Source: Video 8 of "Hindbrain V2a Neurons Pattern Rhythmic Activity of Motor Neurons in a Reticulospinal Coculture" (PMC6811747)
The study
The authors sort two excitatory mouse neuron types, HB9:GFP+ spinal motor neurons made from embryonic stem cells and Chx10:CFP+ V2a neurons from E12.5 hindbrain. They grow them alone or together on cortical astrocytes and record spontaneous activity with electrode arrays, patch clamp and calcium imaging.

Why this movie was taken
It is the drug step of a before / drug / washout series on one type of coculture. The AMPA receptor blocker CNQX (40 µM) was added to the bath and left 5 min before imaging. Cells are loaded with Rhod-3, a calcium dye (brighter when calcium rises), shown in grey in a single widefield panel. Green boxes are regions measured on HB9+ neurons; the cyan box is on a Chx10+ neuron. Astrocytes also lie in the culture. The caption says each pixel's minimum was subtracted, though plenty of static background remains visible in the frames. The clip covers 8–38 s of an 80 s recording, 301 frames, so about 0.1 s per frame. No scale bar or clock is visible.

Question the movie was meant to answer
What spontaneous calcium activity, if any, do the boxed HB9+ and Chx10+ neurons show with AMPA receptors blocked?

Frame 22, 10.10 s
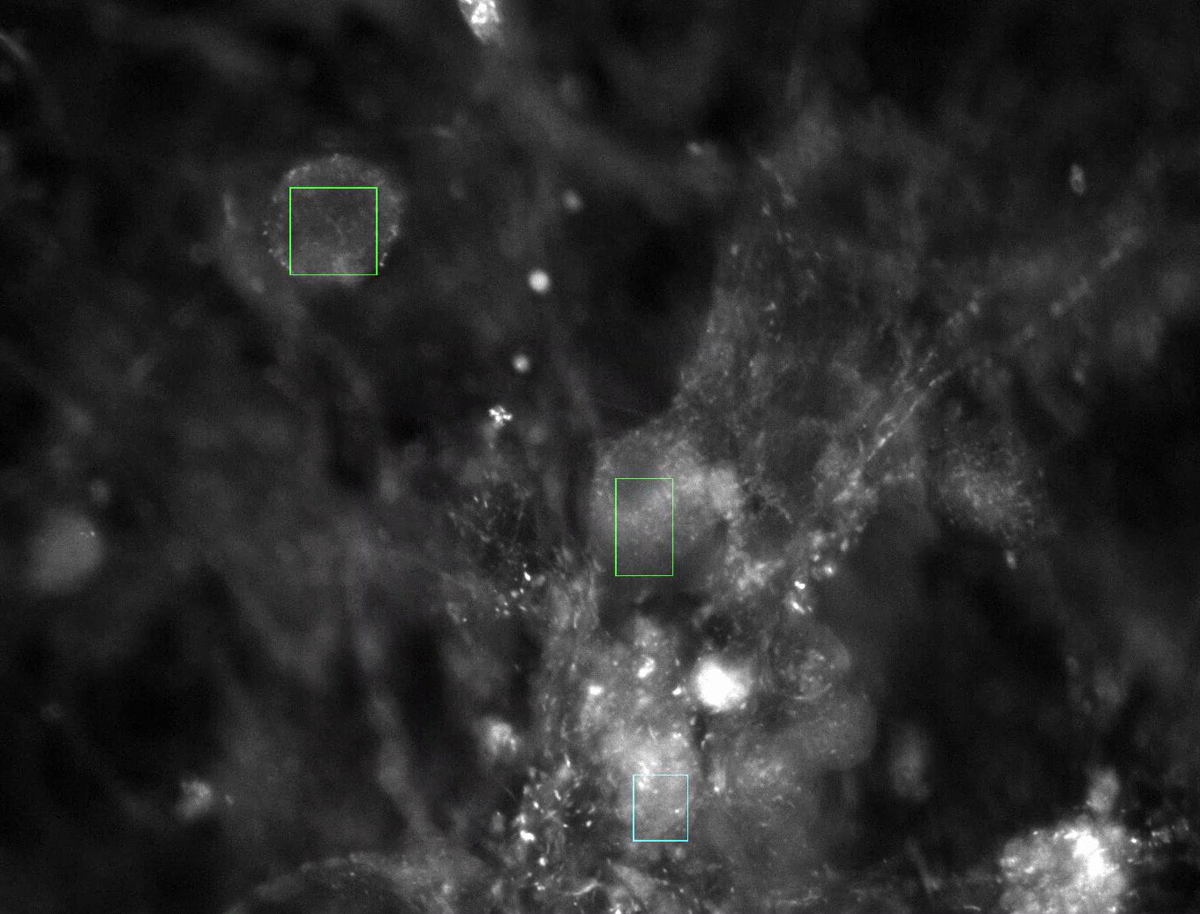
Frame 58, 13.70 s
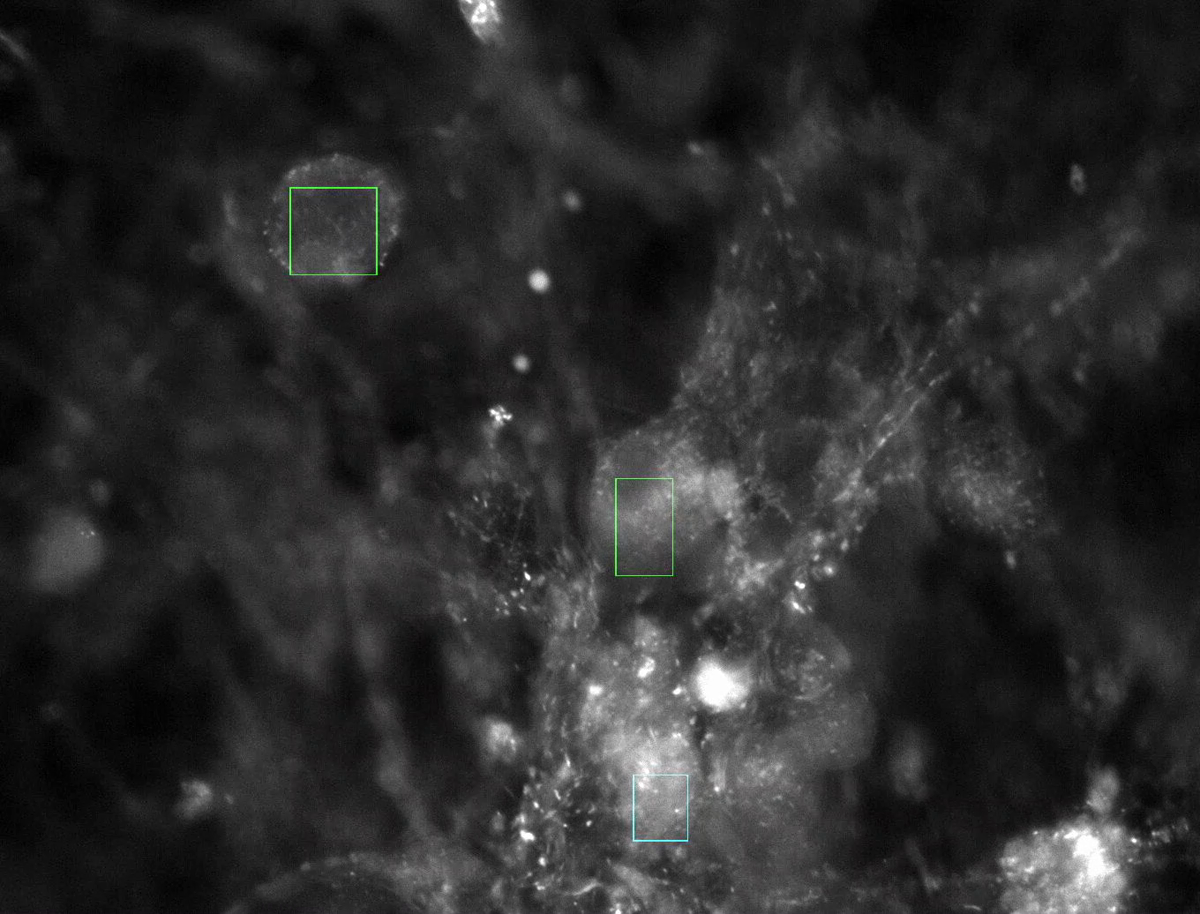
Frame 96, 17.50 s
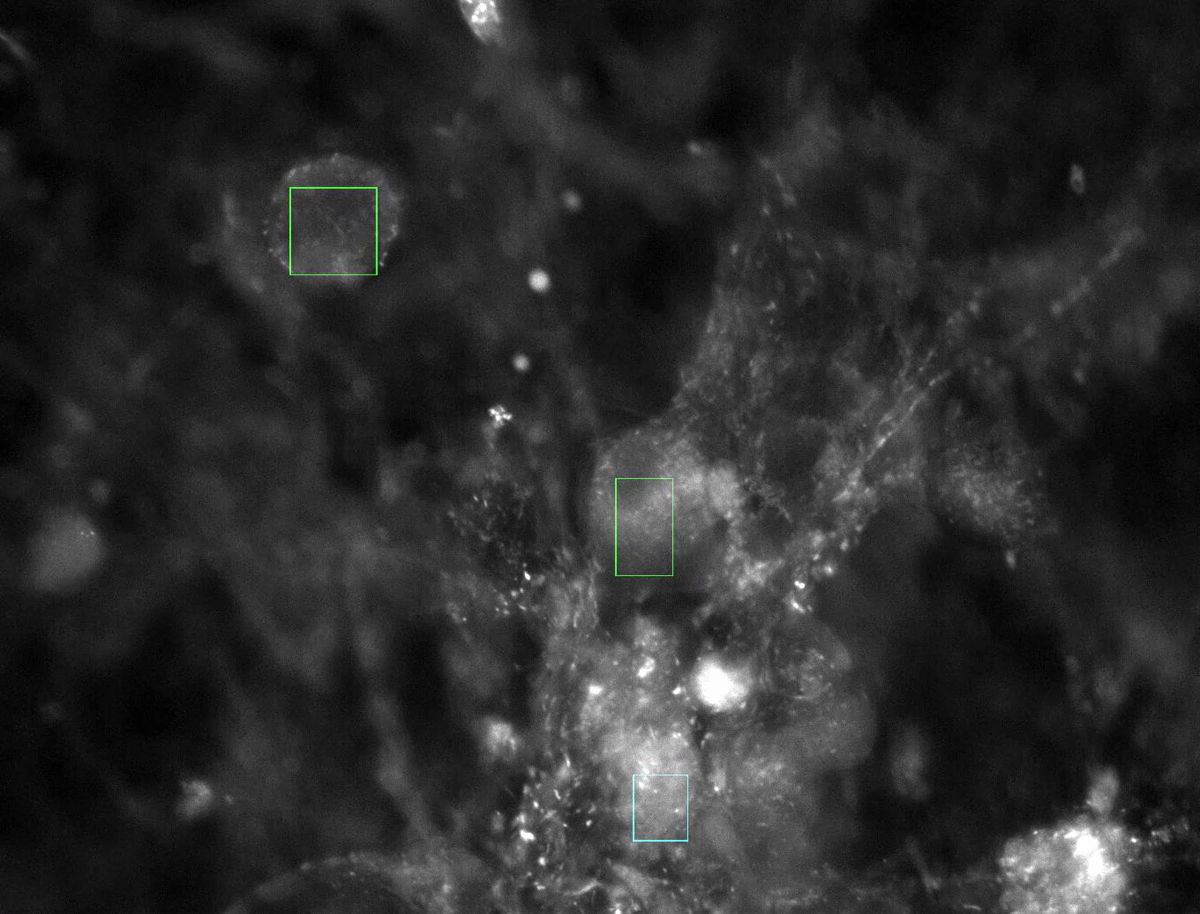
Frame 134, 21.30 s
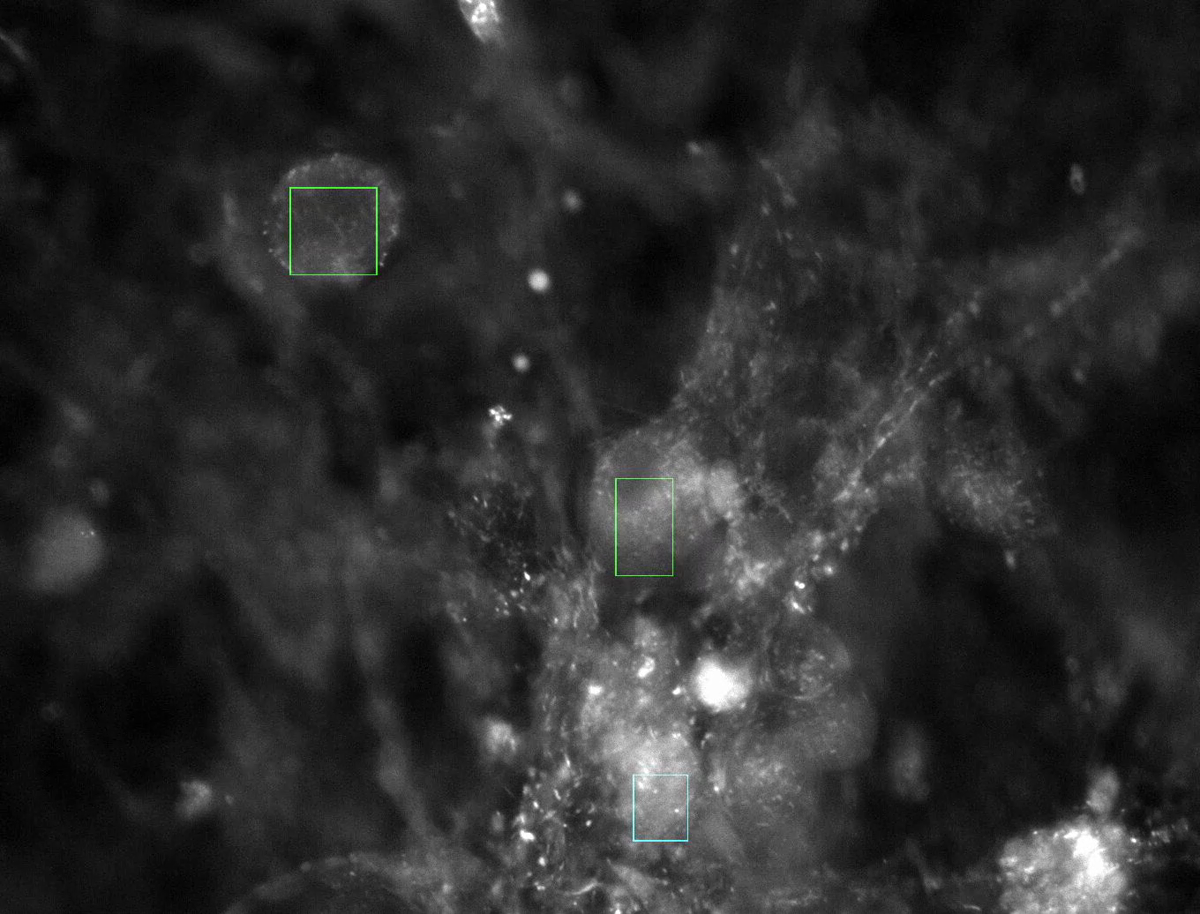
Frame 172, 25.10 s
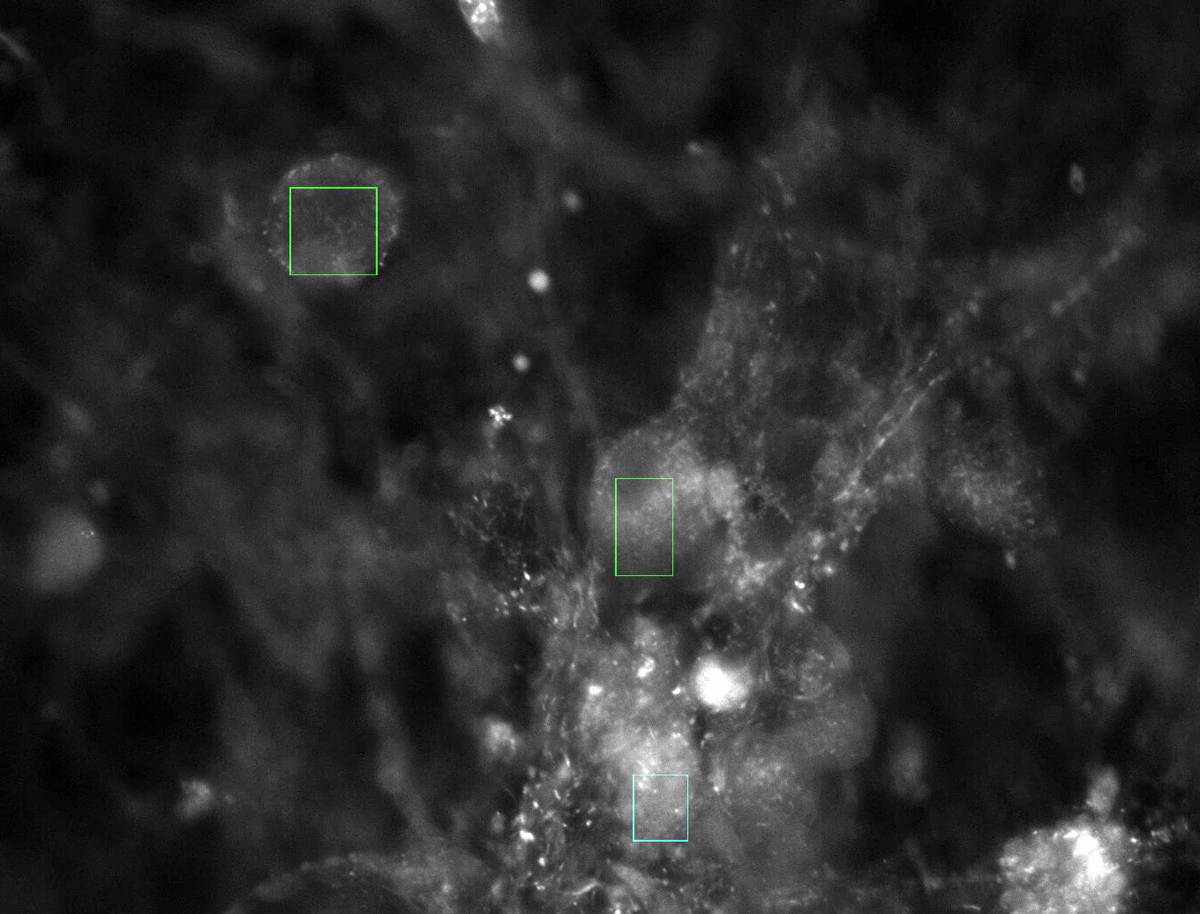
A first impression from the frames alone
A distant neurite flashes with every somatic event, but its size is not tied to the soma's. Seen: the neurite flashes within about 0.1 s of every somatic event. At 31.6 s (frame 237) the soma rises only about 1% while the neurite keeps its usual 16%; at 33.1 s the same neurite size goes with about 3% in the soma. Inference: a coupled partner that sometimes drives this soma only weakly, by a gap junction or non-AMPA synapse, or one cell whose distal spikes sometimes fail to invade the soma. Known: rodent motor neurons are electrically coupled around birth (PMC4395398). Either reading would mean spikes may start away from the soma.

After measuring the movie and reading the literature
Unplotted neurite fires with drug-resistant motor neuron
In one field with AMPA receptors blocked, a spiking motor neuron flashes together with a thick branched process that may belong to a second, off-screen cell, and in 1 of 13 events the cell body gave a half-size signal while the process gave a nearly full one.

Whether one or two cells are seen here cannot be settled from this movie, and one test that might have helped did not. What is seen is narrower. Under CNQX, one boxed HB9+ soma spikes while its boxed neighbours are flat. An event-triggered map also lights up a thick process that enters from the top edge and branches towards the cell cluster. All 13 trunk events fall with a soma event, 12 of them clear in the soma and one marginal; shifted trains match at most 5 times. Control regions stay flat. The synchrony is real in this one field.

The size mismatch rests on one event. At 31.5 s the soma gave about half its usual signal and the trunk about 92 to 95 %, however measured. The remaining events do not show that sizes are unlinked: the overall correlation is 0.79, weak and not significant without the small 36.7 s event (0.46), and the late trunk signal tends to follow the soma, though not significantly once both small events are dropped. More or fewer spikes read through a saturating thin process explains much of it, not all.

I put a second neuron at about 60 %. For it: the process is widest near the frame edge and thins towards the cluster, and no clear GFP neurite follows it in Fig 5I, where the soma's own two processes are visible. Against it: any junction would be hidden by the glowing sheet, the GFP panel is coarse, and after local background subtraction the soma's own dendrites look nearly full-size at 31.5 s, as the trunk does. That last result is what a single cell with a small somatic signal would give. The soma lags by 11 ± 4 ms, but its core is slow and frames are 100 ms, so neither leader nor mechanism is known.

If there are two cells, gap junctions, NMDA, cholinergic or residual AMPA transmission and a shared driver are all open. Newborn motor neurons are electrically coupled, yet shared drive is also favoured for their tight synchrony. In spinal slice cultures the nearest published result is CNQX-resistant activity described as asynchronous.

The paper plots the half-size soma event without comment, measured cell bodies only, and does not mention the process. S7 and S9 are other fields, and uneven soma-to-neurite ratios also occur without drug in S6. This is a single-field lead. A dye fill, a wider view and a gap junction blocker would decide.

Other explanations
1. One cell whose process leaves the frame and returns (about 35 %). For: near-perfect coincidence; own dendrites behave like the trunk after local subtraction. Against: taper runs the wrong way; no clear GFP along it.
2. Distal spikes sometimes failing to invade the soma (about 8 %, inside rival 1). For: 1 clear event of 13 (31.5 s), own dendrites near full-size there, soma later by 11 ± 4 ms. Against: the lag is confounded by the slow soma core; one event cannot establish failures.
3. Varying spike number with a saturating thin process explains the unequal sizes (about 55 %; fits either anatomy). For: saturating beats proportional; late trunk signal tends to follow the soma. Against: saturating fit still p = 0.009; the late correlation is no longer significant without the two small events (r = 0.52, p = 0.12).
4. Changing glow of the sheet makes the small soma event: rejected by ring subtraction (1.3 % against 2.0 to 4.4 %), 45 fit settings and the plain step.
5. Flicker, motion or movie artefact (under 2 %): silent control regions and sharp neurite shape.
6. Astrocyte process (under 3 %): rise within one or two frames, decay about 0.4 s, against seconds in the sheet.

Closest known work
Nearest: PMC7198714 (opened in passages). Embryonic spinal slice cultures, including Hb9-GFP mice; CNQX removes bursts and leaves intrinsic activity at about 30 % of electrodes. Same: drug-resistant spiking. Differs: described as asynchronous, from electrodes. What is left as new: one HB9+ soma firing in step with another process under CNQX.
PMC6811747 (source, opened): soma trace only; drug-free synchrony in Fig 3F.
PMC4395398 (opened in passages): cites transient electrical and dye coupling of newborn rodent motor neurons, and also tight synchrony that survives a gap junction blocker, favouring common drive. Differs: its own data are adult rat.
PMC6397217 (opened in passages): neonatal mouse dye coupling of motor neurons, also with ChAT-negative putative interneurons. Differs: no activity measured.
PMC5851534 (opened in passages): motor neuron to motor neuron excitation abolished by NBQX plus APV; an NMDA part could outlast CNQX. Differs: spinal cord preparations, evoked responses.
PMC4325909 (abstract only): modelled failure of antidromic spikes to invade motor neuron somata; bears on rival 2.

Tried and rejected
Whole-frame flicker or motion: control regions silent. Slow glow as cause of the small soma event: remains after ring subtraction, 45 fit settings and a plain step. Distal site leading: 11 ± 4 ms is confounded by the slow soma core. Soma's own dendrites as proof of a second cell: contrast vanished after local background subtraction. Late shrinkage as proof of a second cell: same. Same-field before and after comparison: S7 and S9 are other fields. Loading other movies failed once for memory and was repeated at half size. One S2 event during a burst was ill-measured (ratio 3.06) and not used.

